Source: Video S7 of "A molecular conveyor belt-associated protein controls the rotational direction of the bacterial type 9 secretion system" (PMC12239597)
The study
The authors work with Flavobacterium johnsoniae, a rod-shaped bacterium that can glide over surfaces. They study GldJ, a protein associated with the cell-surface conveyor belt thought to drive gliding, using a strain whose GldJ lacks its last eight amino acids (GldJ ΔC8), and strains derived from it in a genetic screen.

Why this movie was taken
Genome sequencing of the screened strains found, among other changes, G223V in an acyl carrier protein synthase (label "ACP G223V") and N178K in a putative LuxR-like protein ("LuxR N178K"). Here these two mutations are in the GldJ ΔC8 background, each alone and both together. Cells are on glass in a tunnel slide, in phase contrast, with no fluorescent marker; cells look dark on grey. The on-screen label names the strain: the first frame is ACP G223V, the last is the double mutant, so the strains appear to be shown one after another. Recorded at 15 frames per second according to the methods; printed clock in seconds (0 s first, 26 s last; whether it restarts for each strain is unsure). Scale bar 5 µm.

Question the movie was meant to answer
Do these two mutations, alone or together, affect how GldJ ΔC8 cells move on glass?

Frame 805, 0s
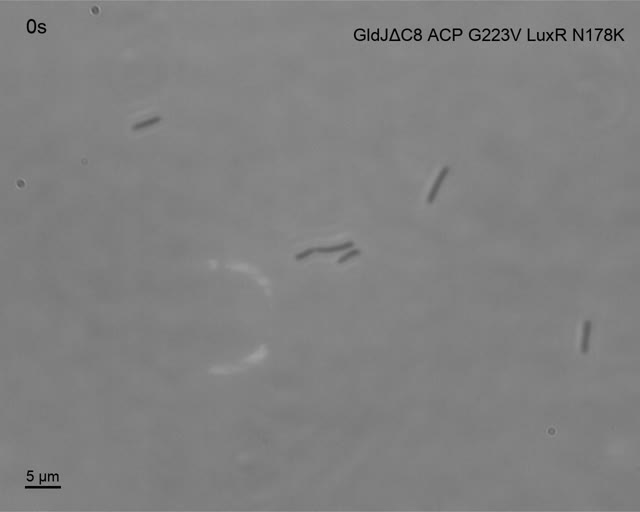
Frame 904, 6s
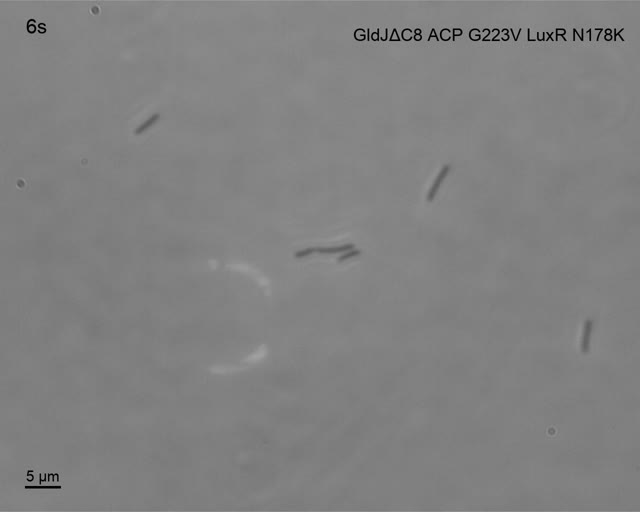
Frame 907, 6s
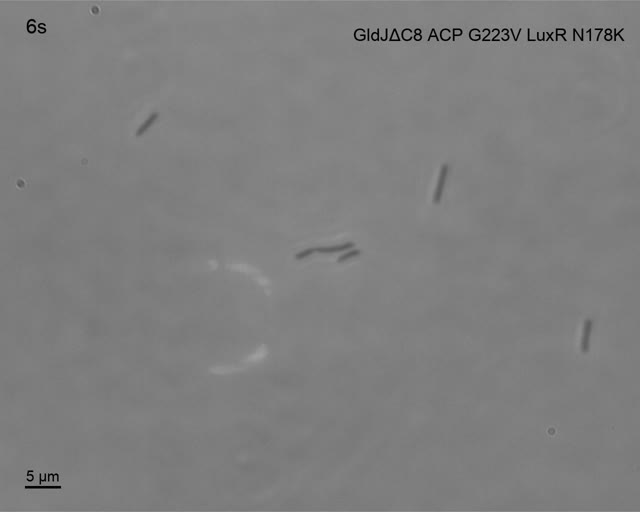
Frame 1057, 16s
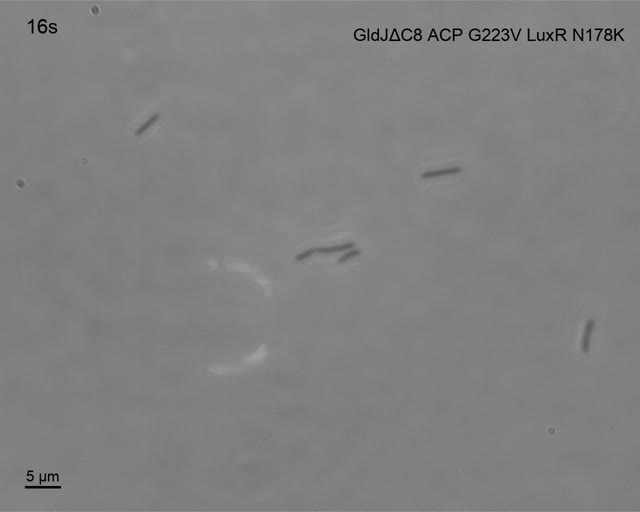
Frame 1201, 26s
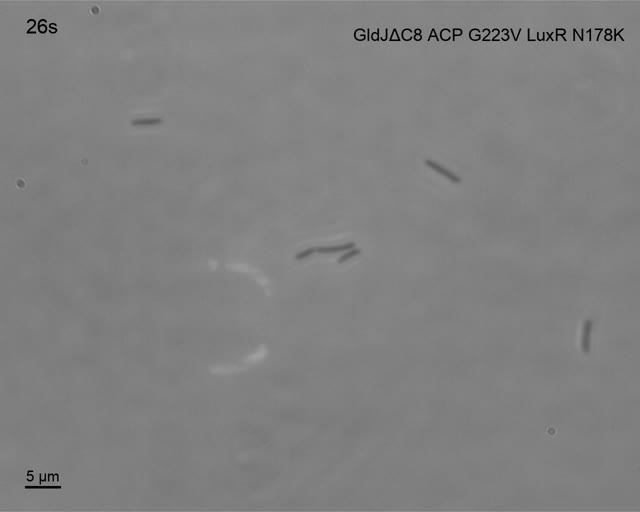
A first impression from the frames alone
One fixed point on the glass seems to serve as the pivot for all 26 s while the body is drawn over it, from near a pole to mid-body. Seen, by eye in sampled frames: in the first 6 s the pole farther from the central group hardly moves while the opposite pole swings, so the contact may already be near a pole, not roughly central as my notes said. The fast turn just after 6 s hinges at about the same place. From 10 s on, the middle of the body lies within about 1 µm of that place at every sampled angle. Inference: one adhesive contact stayed on the glass while its position on the body shifted by roughly 2 µm, close to half a cell length, within about 3 s. Established: in the usual model, adhesins are carried along the body on a GldJ-associated track at micrometre-per-second speeds. Without the GldJ tail, a cell may therefore still carry a bound adhesin for one short stroke, and fail at repeating strokes or passing the load to the next adhesin. Slipping over a loose contact, or release and recapture nearby, remains possible.

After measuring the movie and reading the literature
A stuck bacterium slides across one anchor point
A bacterium from a strain that hardly travels stays on one spot of the glass for 26 seconds, yet in short bursts its body slides back and forth over that spot, from one end to the middle.

What cannot be shown comes first: no adhesin is labelled on this cell and there is no de-energised control, so the cause of the movement is untested. What can be shown is the movement itself.

Flavobacterium johnsoniae glides by carrying sticky surface proteins along its body on a conveyor-like track. When the last eight amino acids of the track protein GldJ are removed, cells hardly travel (Fig 2), and the two extra mutations in this movie do not help (Fig S3).

I followed the named double-mutant rod through every available frame. Its long axis always passes through one point on the glass, with an rms miss of 0.06 µm, while the rod turns through about 340°. The point is not fixed on the body. It lies about 0.5 µm from one pole, reaches that pole, goes back and forth, then moves to mid-body: a range of 2.7 µm on a 5 µm cell. An anchor fixed on the body fits 11 times worse. Drift, flow and tilt do not explain it. The method also recognises the opposite case, in a neighbouring rod and in the tethered GldJ ΔC8 cell of Video S2.

The first reader's observation is right, with one correction: there are several strokes, in both directions, separated by pauses.

How general is it? Of 7 tracks in this movie that turn enough to test, 3 behave this way: this cell and two ACP-only cells. No other opened movie shows it as cleanly.

The likeliest meaning is that one contact holds the glass while a weakened track still moves it along the cell. The source paper shows labelled SprB shuttling over a short stretch of GldJ ΔC8 cells, and the model in PMC9870892 has substrate-bound SprB staying still as the body moves over it. This is a new, measured case of a known kind.

Whether motors drive the strokes is less certain. In the named cell the steps persist more than chance (shuffle p 0.002), but in the two other sliding cells they do not (p 0.25 and 0.42). Burst speeds of about 1.1-1.4 µm/s also exceed the published ΔC8 values, and the fast turn is counterclockwise where tethered ΔC8 motors turn clockwise, though it is under one revolution. Passive slip of a loose tether remains open. Tracking poles in many GldJ ΔC8 cells with SprB labelled, with and without CCCP, would decide.

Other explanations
- Passive slip or thermal sliding of a loose tether (about 20%). For: the shuffle test fails in 2 of the 3 sliding cells, and pauses with hops could be pinning and release. Against: persistent steps in the named cell (p 0.002) and plateau scatter of only 0.02-0.05 µm. A CCCP control would decide; none exists here.
- Release and recapture nearby, or several adhesins within about 0.2 µm (about 10%). For: the miss rises to 0.15-0.18 µm at about 4.4-5.6 s. Against: continuous movement with the axis locked to the point in the main stroke.
- Fluid flow or stage motion (under 3%). Against: drift at most 0.03 µm; centre displacements uncorrelated between cells (r -0.12 to 0.05); neighbours moved less than 0.25 µm in the main stroke.
- Tilt (under 3%). Against: apparent length near 5.0 µm except at 7.6-7.8 s, before the main stroke.
- Swapped poles in the fast turn (under 2%). Turning steps were about 50° or less per frame, with the same pole at the anchor.

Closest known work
- PMC9870892 (opened at passages), nearest in principle: SprB moving toward the lagging pole is dragged by the substratum, and its model has firmly attached SprB propelled along rails while stationary on the substratum, so the cell moves. Differs: gliding cells with labelled adhesins; no single pivot held for 26 s in a poorly moving mutant.
- PMC12239597 (source, opened), nearest in strain: labelled SprB moves back and forth over a short stretch of a GldJ ΔC8 filament. Differs: label on the adhesin, not an anchor on glass.
- PMC8986121 (opened at passages) and PMC13104615 (opened at passages): motor and conveyor models; no such pivot in the passages read.
Left as new: the measured glass-fixed, body-moving pivot in GldJ ΔC8-background cells, with reversing strokes and pauses. Older work on pivoting and flipping is recalled, not tested.

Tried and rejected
Windowed least-motion pivot fits: unreliable where angle SD was only 3-4°, replaced by the fixed-point line fit. A first crop truncated the rod in the turn, redone larger. Flow, drift, tilt, pole swap and a body-fixed anchor tested and rejected. Survey of all cells in three movies: cells turning under 30° cannot test a fixed pivot. Shuffle test added: positive in the named cell, negative in the two other sliding cells. Bead in S4 located only relative to the image, not the cell, so not used. Seven literature searches with further wordings found no closer case (eight in all).

